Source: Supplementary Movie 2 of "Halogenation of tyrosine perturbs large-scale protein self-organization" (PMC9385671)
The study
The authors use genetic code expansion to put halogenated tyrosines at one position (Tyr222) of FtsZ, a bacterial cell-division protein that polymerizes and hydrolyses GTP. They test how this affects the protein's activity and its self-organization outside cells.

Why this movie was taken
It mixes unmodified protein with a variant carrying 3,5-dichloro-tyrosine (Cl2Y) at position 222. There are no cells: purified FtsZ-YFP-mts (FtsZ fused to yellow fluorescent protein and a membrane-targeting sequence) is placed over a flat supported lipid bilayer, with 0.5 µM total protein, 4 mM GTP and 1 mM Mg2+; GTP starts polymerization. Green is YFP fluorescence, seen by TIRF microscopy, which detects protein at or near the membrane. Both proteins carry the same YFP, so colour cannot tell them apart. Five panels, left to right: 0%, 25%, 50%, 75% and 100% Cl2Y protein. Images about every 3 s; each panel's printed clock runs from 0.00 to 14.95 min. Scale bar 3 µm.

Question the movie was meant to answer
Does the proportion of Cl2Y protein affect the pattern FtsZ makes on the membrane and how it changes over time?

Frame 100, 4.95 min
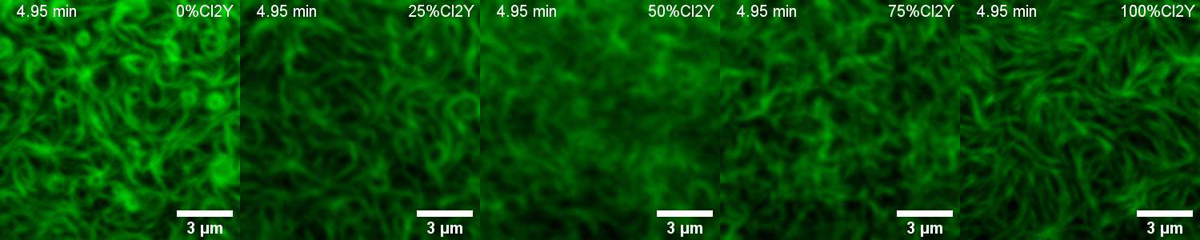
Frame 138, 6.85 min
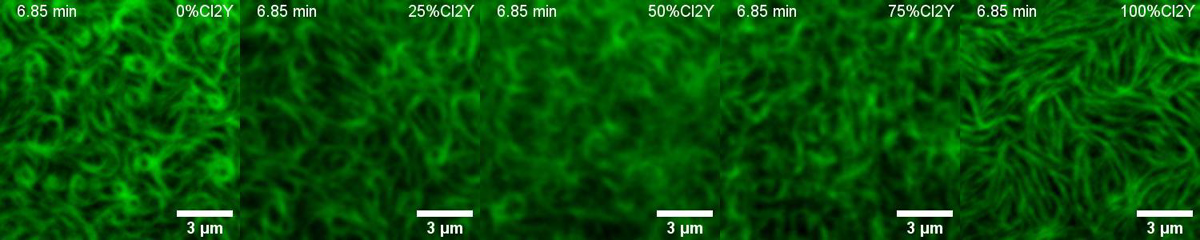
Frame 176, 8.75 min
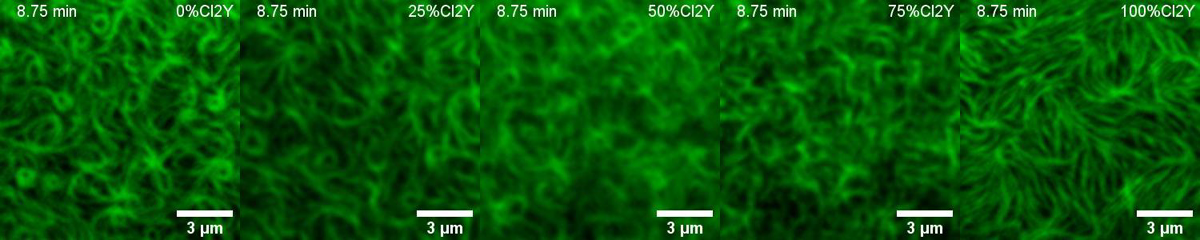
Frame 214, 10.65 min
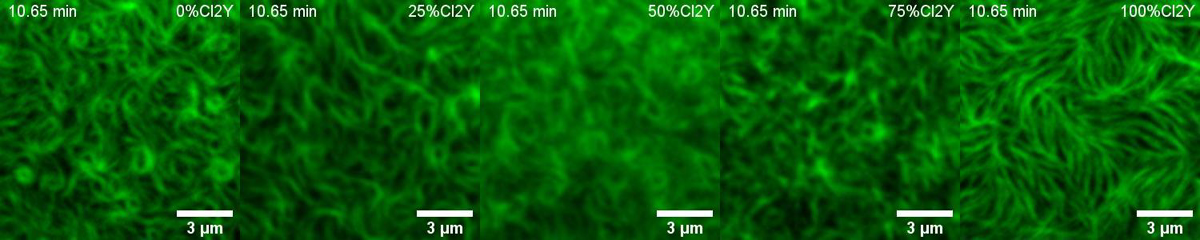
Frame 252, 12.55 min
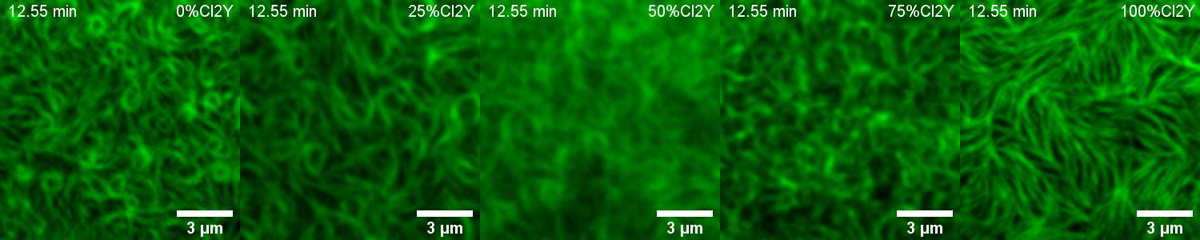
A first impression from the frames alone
The 75% mixture remodels fastest and has neither stable rings nor stable streams, so the mixing series is not monotonic. Seen: straight strands, bent tracks, compact patches and radiating junctions appear and vanish within tens of seconds throughout, while 0% keeps some rings and 100% keeps streams. The earlier notes measured the lowest pattern similarity after one minute in this panel. Inference: a minority of unmodified subunits may create weak points or mismatched curvature in Cl2Y-rich filaments. Alternatively, two polymer populations may disrupt each other's order. A frustrated state between ring-forming and aligning regimes would not be predicted by averaging the two pure behaviours.

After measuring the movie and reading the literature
One 75% FtsZ field loses its pattern fastest
In the single field filmed, a 3:1 blend of chlorinated and normal FtsZ forgets where its filaments were three or more times sooner than the other four panels, although its filament fronts keep the same pace as in the other blends; whether mixing the proteins causes this is untested.

The limit comes first: there is one field at 75%, and the claim that mixing causes its behaviour needs replicate fields, two colours and turnover measurements, none of which the files contain.

FtsZ filaments appear to move because they grow at one end and shrink at the other. A pattern lasts when new filaments keep following old tracks. The first reader said the 75% mixture keeps its pattern for the shortest time. In this movie that is correct, in 1 of 1 field.

I measured how alike two band-passed images are as the gap between them grows. Similarity halves in 24 s at 75%, against 75-121 s in the other four panels. All six tiles agree, and time blocks never overlap another panel. Filament direction is forgotten fastest too. Drift, saturation, repeated frames, noise, blur and displayed brightness do not explain it. Beyond about three minutes, however, the drifting stripes of 100% become less alike than the 75% mesh.

A threefold faster decay could mean a wrong clock. Growth at a filament's front and loss behind it leave a signature in difference images. At 75% that signature matches 25% and 50% best with no time scaling, and rejects a scaling of 1.5 or more. So a clock error or much faster fronts relative to those mixtures is unlikely. Against the pure proteins the match is worse: 75% looks about 1.25 times quicker than 0% and 1.5 times quicker than 100%. Moderately faster fronts are therefore not excluded there. The likely main difference, inferred, is that tracks are not reused; by eye, space-time slices meander at 75%.

The cause is unsettled. Frustration between ring-forming and aligning filaments fits, and so does weak bundling. A chamber difference is almost as likely. Unmixed ClY in Movie 1 also remodels quickly, with a half-time of 36 s, and the paper's own 75% still looks more like its 25% and 50% stills, with some rings.

The paper reports gradual trends only: fewer, larger and slower rings with more Cl2Y. I found no measure of whole-pattern persistence, and its GTPase and FRAP data are for pure proteins. Caldas et al. (PMC6917738), using the same kind of correlation, showed reorganization changing about fourfold at unchanged treadmilling speed. The decoupling is known; a mixture less persistent than both pure proteins was not found in print. The decisive test is the same measurement on the three replicates the authors say they made.

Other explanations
1. Field or chamber difference (bilayer, surface density, preparation) unrelated to composition, about 43%. FOR: one field per condition; this panel starts nearly empty (mean 0.1); unmixed ClY also has a short half-time, 36 s, and Movie 1 half-times run from 36 s to at least 300 s, the longest lag tested; the Fig. 3b still at 75% shows longer curved filaments and some rings and looks closer to 25/50%. AGAINST: uniform over tiles, stable for 11 min, unaffected by displayed-brightness binning; none of these tests a chamber difference.
2. Wrong time base or sparser sampling, under 4% for 1.5-fold or more. FOR: the decay resembles the 25/50% decay stretched about threefold. AGAINST: front profiles reject time scaling of 1.5 or more against 25/50%; Methods state 3 s.
3. Noise or blur, under 3%: rejected.
4. Faster treadmilling or turnover in the mixture, about 6%. FOR: front scale about 1.25 against 0% and 1.5 against 100%; flow about 1.3 times that of 25/50%. AGAINST: equal front scale with 25/50%; the paper's ring velocity is lowest at 75%; Cl2Y GTPase is about a quarter of wild type. My whole-mesh measure and the paper's ring velocity therefore do not order the panels alike.
5. Frustration or weak copolymer junctions: a possible cause of the best explanation, untested.

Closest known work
Nearest, PMC6917738 (passages opened): FtsZ/FtsA on bilayers, same temporal image correlation; ZapA makes reorganization about 4-fold slower without changing treadmilling velocity. Same: persistence decoupled from treadmilling and tied to order. Different: a crosslinker, replicated. Left as new: only that a mixture of two FtsZ variants may be less persistent than both pure proteins, in one field.
PMC10709145 (passages opened): density and flexibility select disordered, ring or nematic states; L169R filaments straighter and less dynamic. No mixing series seen.
PMC8142252 (passages opened): FtsZ1 restrains FtsZ2 assembly without raising GTPase. Same: one FtsZ can destabilize another. Different: solution assays.
PMC5979038 and PMC7320174 (passages opened): same FtsZ-YFP-mts system; rings depend on surface density, speed on GTPase and membrane binding. No mixture persistence seen.
PMC11473364 (abstract opening only; not opened): treadmilling aligns filaments by dissolving misaligned ones.

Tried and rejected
- Ring template detector: gave 0.166 rings per um2 in 100% Cl2Y, which the paper says forms none, so its counts are discarded.
- Tangential optical flow as absolute speed: 12 nm/s for wild type against about 20 in the paper, and only about 1.4-fold higher when frames are subsampled threefold; not used.
- Elastic registration to separate sideways motion from turnover: restores 0.95 in 75% but also brings unrelated frames to 0.88-0.90, so it cannot discriminate.
- Time-stretch of the decay as proof of a clock error: fits roughly, but front profiles contradict it.
- My first wording, fronts as fast as in all panels: narrowed, because it holds against 25% and 50% only.
- First drift script crashed, rerun.

